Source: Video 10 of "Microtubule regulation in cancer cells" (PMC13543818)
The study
The author uses live imaging and computational tracking of growing microtubule tips in cultured cells and patient-derived samples to ask how microtubule behaviour differs between cell types, with oncogene expression and with drug treatment.

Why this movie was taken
It belongs to a set on dividing human retinal pigment epithelial cells (hTERT-immortalized RPE) engineered to constitutively overexpress the MYC oncogene (RPE-MYC); the comparison line, RPE-NEO, expresses very little MYC. The single grey channel shows EB1, which binds transiently to growing microtubule plus ends and appears as small bright moving spots ("comets"); the label is probably EB1ΔC-2xEGFP, the construct named for other cells in the paper. One panel, 120 frames. Frame interval and scale are not stated for this movie; the organoid movies in the paper were 120 images at one every 0.5 s. No clock or scale bar is visible in the frames shown.

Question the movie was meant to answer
How are the growing microtubules of the mitotic spindle arranged in cells overexpressing MYC, and how do they behave over the recording?

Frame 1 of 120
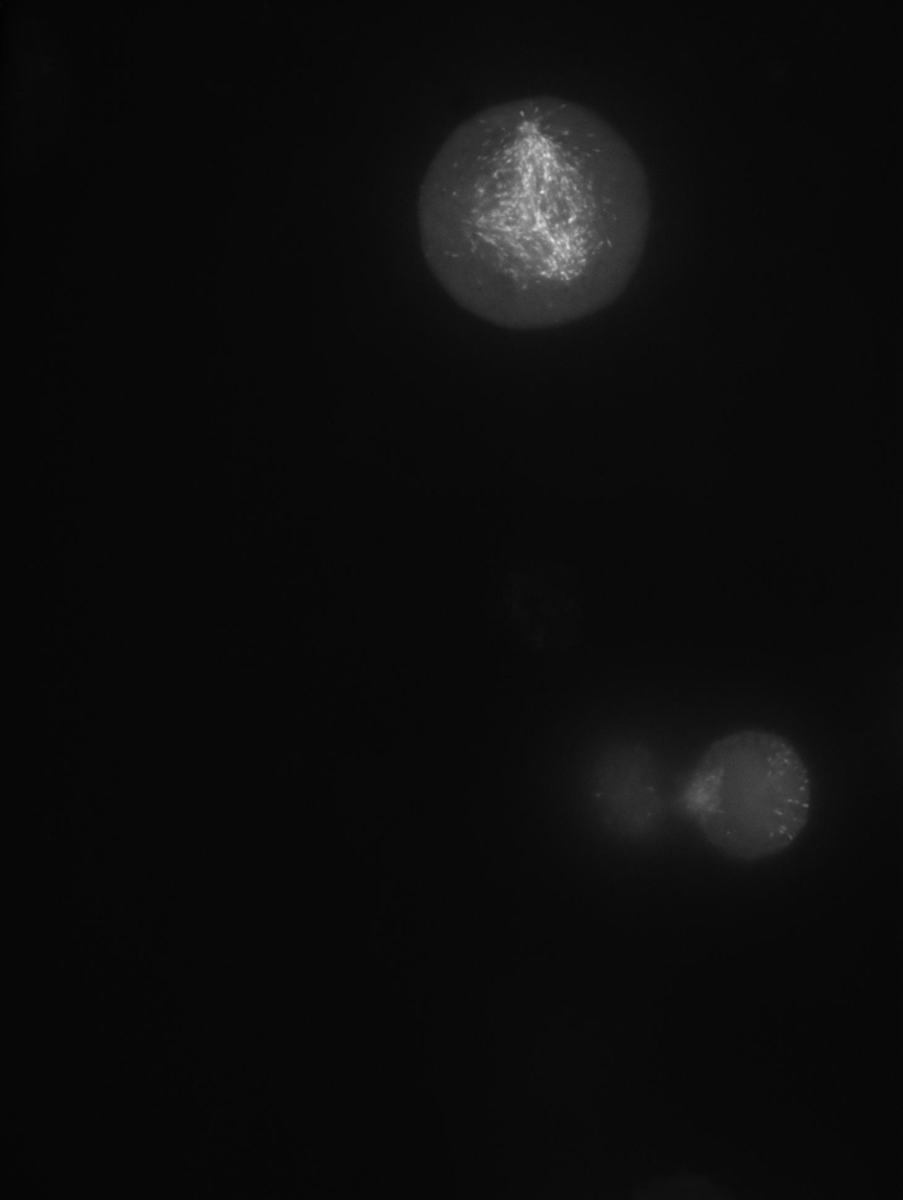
The large rounded cell is in mitosis, with a dense spindle whose microtubules are actively polymerizing. EB1 marks only growing plus ends, so each comet is one elongating microtubule, and the haze filling the cell is mostly unbound EB1. From other work, centrosomes and pre-existing microtubules nucleate new ones; plus ends grow outward to capture kinetochores, overlap with opposing fibres or reach the cortex, and motors focus minus ends into poles.

Here comets fan from one sharply focused pole near the cortex, with a few astral tips beyond it. The opposite side is not a matching single pole: comets crowd into a broad cluster and also converge at a flank, making the array roughly triangular. This suggests a multipolar, possibly tripolar, spindle, although a tilted bipolar one could look similar. Comet-poor gaps inside are probably chromosomes, which are unlabelled, so prometaphase or metaphase is likely but unproven.

The smaller neighbouring pair looks like daughters in late division: EB1 gathers where they meet, probably the midbody region, and comets dot one daughter's far cortex. The mitotic cell is much wider than either daughter, possibly reflecting extra genome content.

The recording will test whether the poles persist and how growth is directed. Without a RPE-NEO comparison, it cannot attribute this geometry to MYC.

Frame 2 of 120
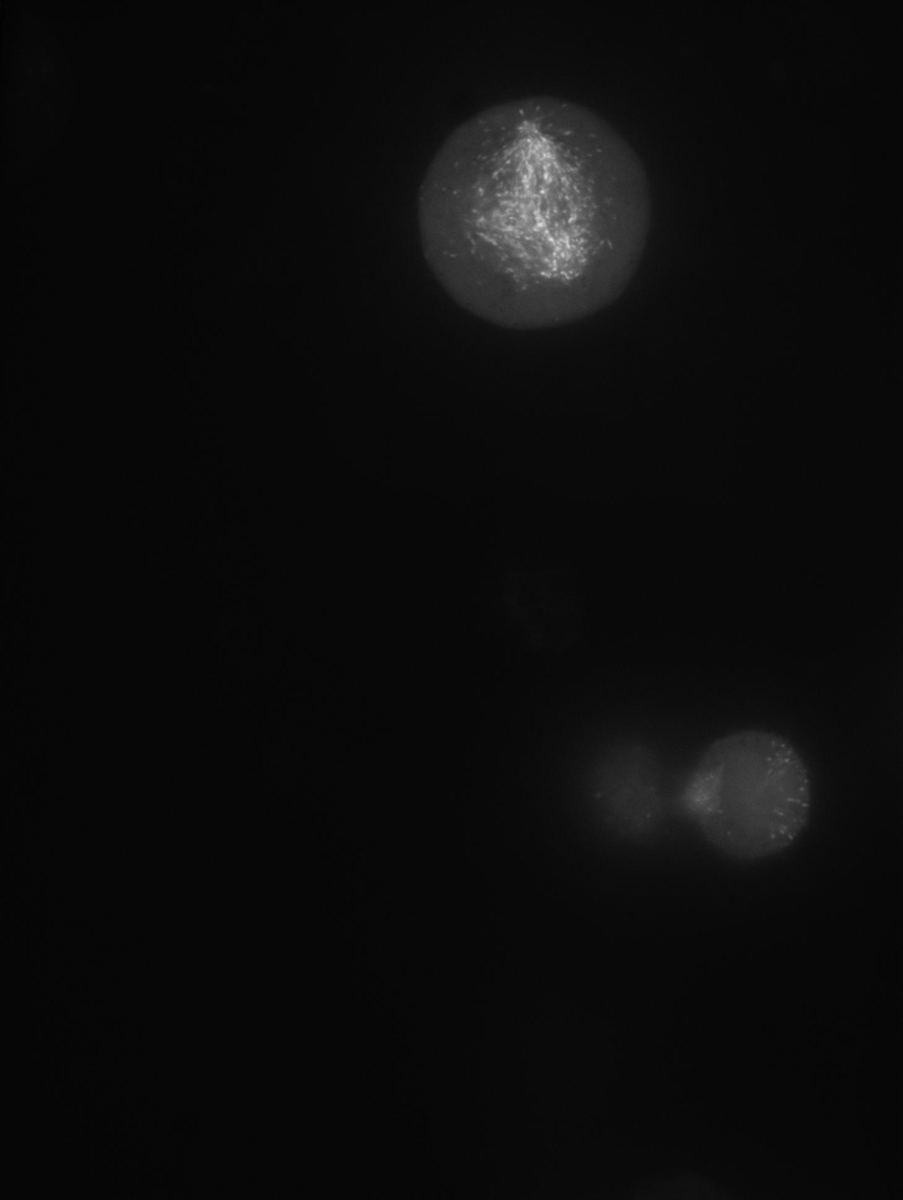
Astral microtubules around the sharply focused pole are lengthening outward. Several isolated EB1 comets beside and beyond this pole can be matched between the two frames, and each has advanced by roughly a comet length or less, away from the pole and toward the cortex. That direction supports the pole being a true organizing centre, with minus ends gathered there and plus ends adding tubulin outward. EB1 exchanges rapidly at tips, so a moving comet reports a growing end rather than a microtubule sliding as a whole, although sliding could add to the displacement.

Comets inside the spindle are too crowded to match reliably, so growth there cannot be assigned to a particular pole. The triangular outline, the flank convergence and the broad opposite cluster all persist, as expected if the spindle's architecture turns over more slowly than its tips advance. One step cannot separate a tripolar from a tilted bipolar spindle, and the neighbouring daughters show no clear change.

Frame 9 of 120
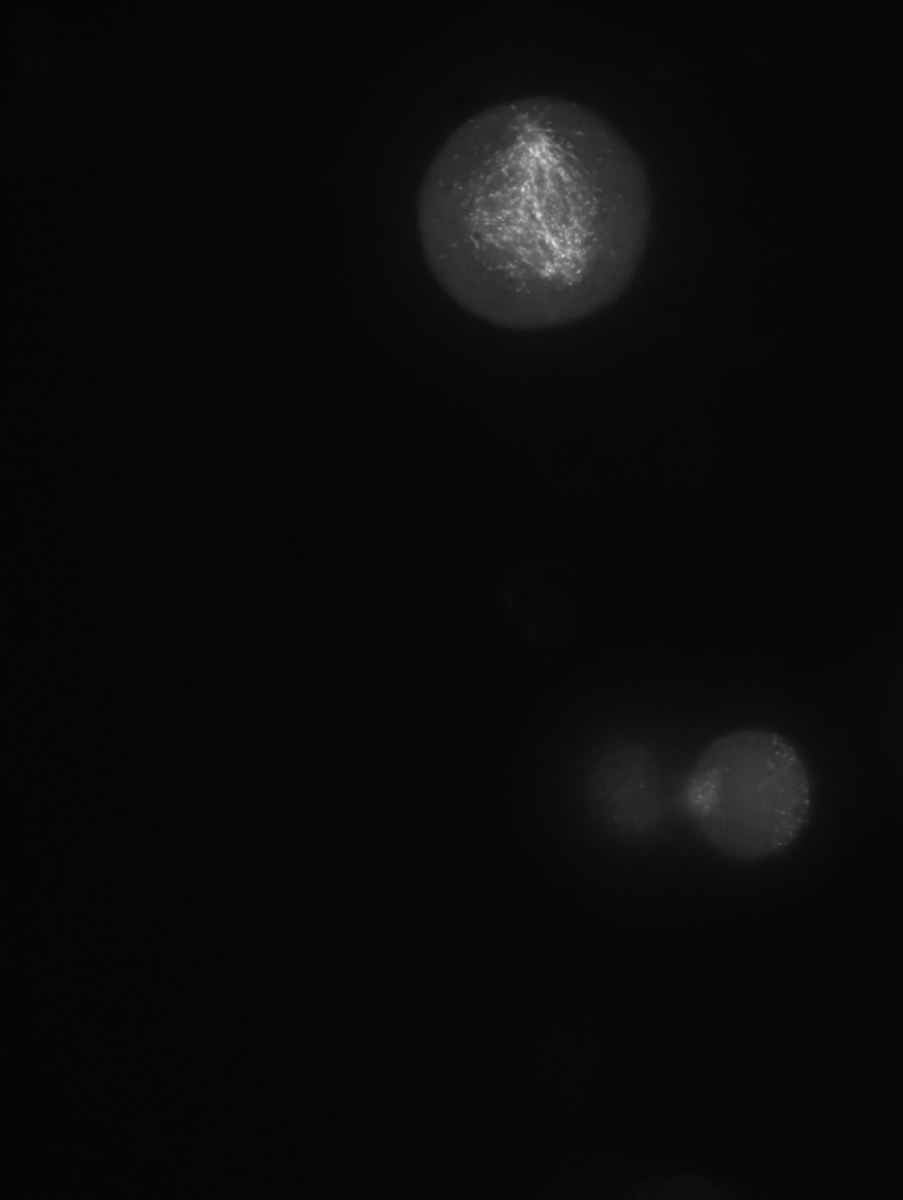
Microtubules keep growing outward from the focused pole while the spindle itself holds its shape. Isolated comets on either side can be followed across these frames, and they have moved toward the cortex by about one-twentieth of the cell's diameter. Nearby tips cover similar distances, as expected for individual plus ends polymerizing at similar rates; a true speed needs the missing time and length scales.

Comets now radiate around more of this pole, including toward the nearby cortex, so it looks more clearly like a centrosomal aster. Continued nucleation probably replaces tips that pause or depolymerize, although movement through focus also changes which comets are visible.

The broad opposite cluster persists, and comets align along a track running into it from the spindle centre, probably a microtubule bundle. The flank looks like a looser scatter, but several of its tips grow from the spindle's edge inward or along its margins. Neither the focused pole nor the opposite cluster would send tips that way, so microtubules may also be organized from a third focus at the flank; with few tips traced so far this is tentative. The pole does not visibly shift and the spindle does not elongate, so there is no sign of anaphase.

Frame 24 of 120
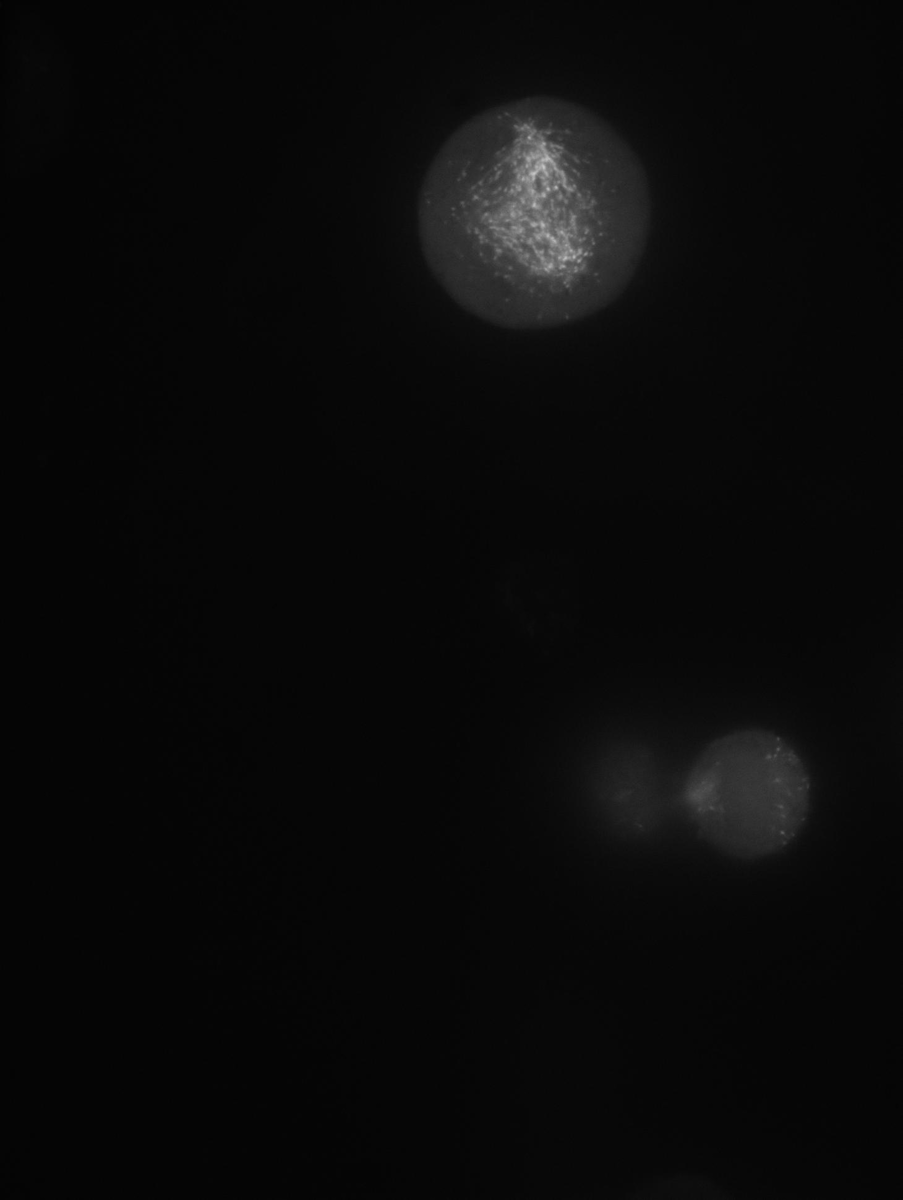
The spindle keeps its shape while the set of growing microtubules inside it turns over. The focused pole, the roughly triangular outline and the broad opposite cluster all hold their places, but the comet pattern has been extensively rearranged. This fits a steady state in which new growth balances pausing and catastrophe, while motors and crosslinkers probably maintain the architecture.

The track leading into the opposite cluster is no longer sharp in a single view, where comets form a mesh around comet-poor gaps. Over the interval as a whole, however, tips keep running along the same line, only less densely. That supports a bundle that outlasts the comets on it, although a change of focus could also thin them.

A few plus ends now lie beyond the opposite cluster and grow toward the far cortex. They are probably astral microtubules, which favours that cluster containing a pole, perhaps tilted or poorly focused. At the flank, tips continue to grow from the margin into the spindle, a direction that two poles alone do not explain, so a third organizing focus there gains support even though it has no radial aster. Nothing indicates anaphase.

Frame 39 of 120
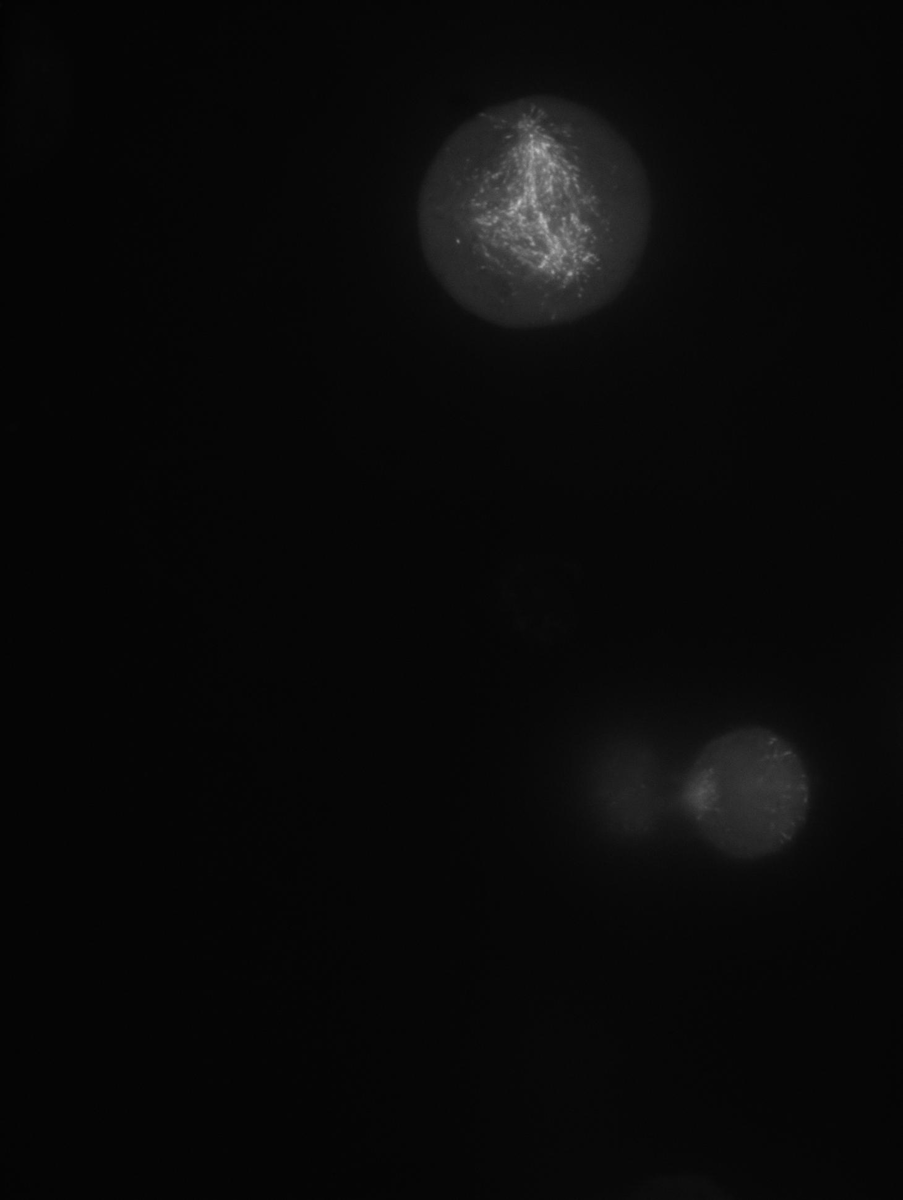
Growing plus ends inside the spindle have become more ordered, lining up along shared routes while the overall architecture holds. The mesh has given way to a three-armed pattern: a dense track of comets runs from the focused pole to the spindle centre, where one branch turns toward the flank and another enters the opposite cluster. It sharpens gradually over the second half of the interval.

The branch into the opposite cluster follows the same line as at the start, so a lasting bundle along which successive microtubules grow, perhaps by branching nucleation or crosslinking, looks plausible, though a change of focus could also sharpen it. The comet-poor spaces between the arms may hold chromosomes.

Growth direction now says more about the flank than its shape does. About half of the tips traced in that part of the spindle fit neither of the other two centres, and nearly all of these fan out from the flank, most of them into the spindle. A tilted bipolar spindle should not send plus ends inward from its side, so a three-way organization is now the likelier reading. The flank still lacks tips radiating to its own cortex, so whether it holds a centrosome is open.

Around the focused pole, short comets form a rosette and a few reach the adjacent cortex, confirming continued astral growth. The spindle has not elongated, and the daughters change little.

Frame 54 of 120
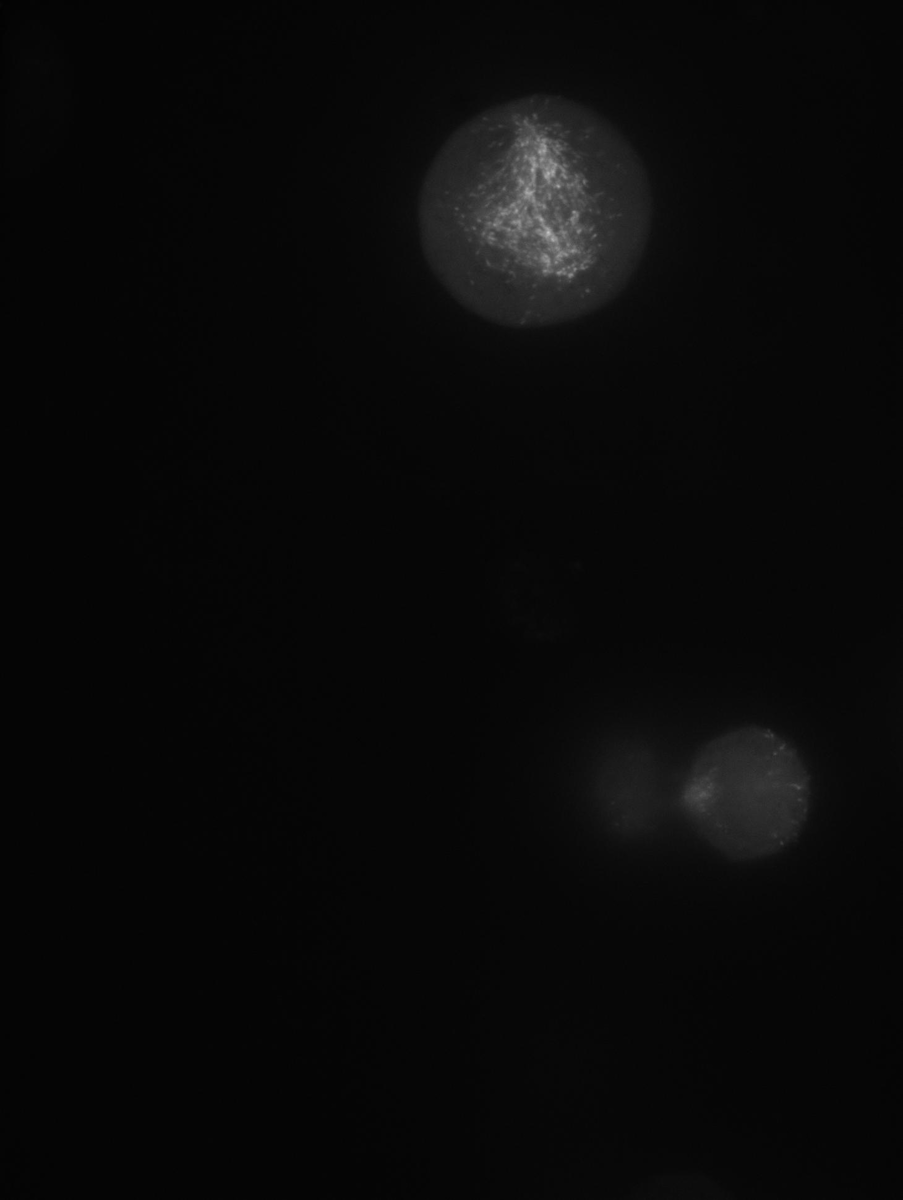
The spindle keeps sending new plus ends along the same routes, so the three-armed pattern now looks like lasting architecture rather than a chance alignment. The track from the focused pole to the spindle centre and the branch into the opposite cluster persist throughout the interval and are at their most distinct, although individual comets within them are rearranged. Crosslinked bundles or branching nucleation probably guide this repeated growth; EB1 alone cannot show the underlying lattice. The arm toward the flank is now more diffuse.

More isolated tips lie outside the spindle beside the flank, but similar ones also appear on the opposite side, so these alone do not mark a pole. The stronger evidence is still direction: tips continue to grow from the flank into the spindle and along its edges, which keeps a third organizing focus the likelier reading. Comets near the far cortex again suggest astral growth beyond the opposite cluster.

The focused pole stays near its cortex and the spindle does not lengthen or separate, so there is still no sign of anaphase. The daughters retain EB1 at their junction.

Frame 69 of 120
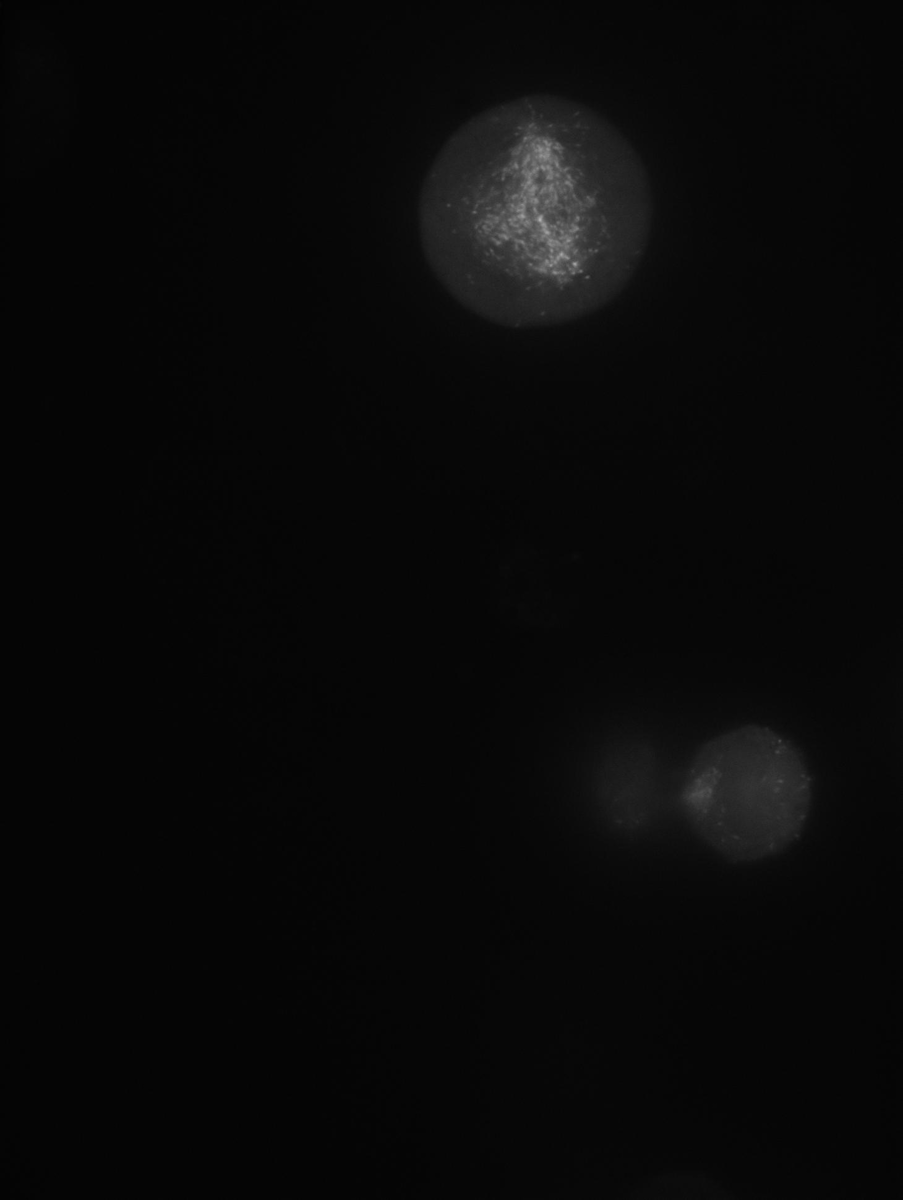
Microtubule growth has spread back out from the shared routes into a mesh, while the spindle keeps its triangular outline and length. The three-armed pattern stays recognisable through about the first two-thirds of the interval, then the track from the focused pole to the spindle centre loosens around rounded, comet-poor gaps. The stretch running into the opposite cluster stays distinct, whereas the arm toward the flank has become diffuse. Bundles may persist while the density of growing tips along them fluctuates, or they may shift out of focus. The gaps could hold chromosomes.

The focused pole now looks blunter, with dense comets beginning slightly deeper in the cell, probably from local turnover or a small tilt. A short file of tips still reaches from it toward the nearby cortex, so astral growth continues. The flank holds a crowd of comets, and although they form no radial aster, many still grow inward from the margin, so the three-way organization of growth outlasts the three-armed pattern. There is no sign of anaphase.

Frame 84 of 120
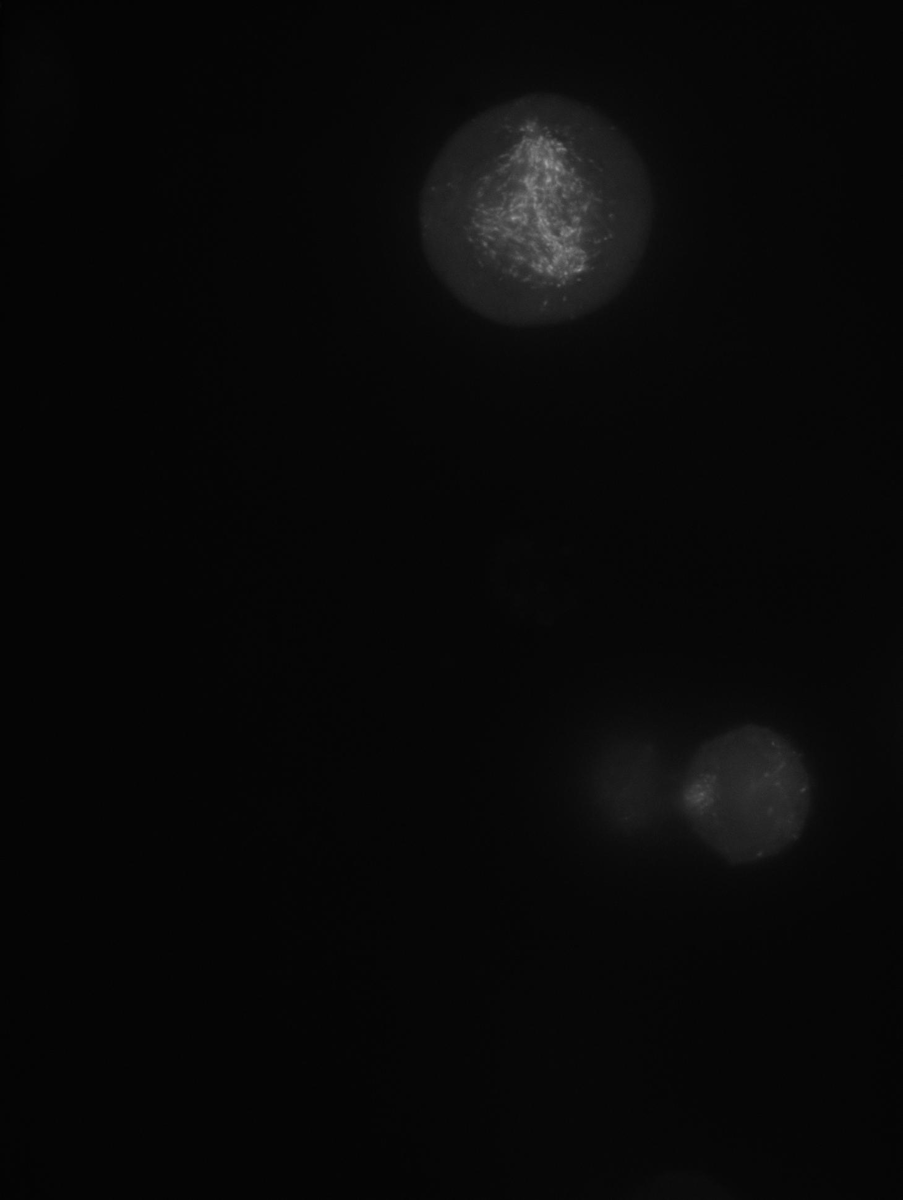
Plus-end growth has again concentrated along a central route, while the spindle's triangular outline and length hold. The stretch into the opposite cluster stays traceable through the interval, and by its end a curved file of comets links it back toward the focused pole. That stretch has kept nearly the same line since the start, sharpening and fading without being lost, which strengthens the case for a lasting bundle whose growing-tip density fluctuates, although focus changes could contribute.

At the focused pole, a small knot of comets sits toward the cortex, separated by a thin gap from the dense spindle. Tips at the knot grow toward the cortex and those beyond the gap grow into the spindle, so the organizing centre probably lies where they part, at the knot's inner edge or the gap. The bluntness I noted at frame 69 need not mean that the pole was reorganizing.

The opposite cluster looks rounder, with isolated tips beyond it growing toward the far cortex, consistent with a tilted or loosely focused pole. Comet rows at the flank include tips growing inward from the margin, so a third organizing focus remains likely without a radial aster. Nothing suggests anaphase, and the daughters retain EB1 at their junction.

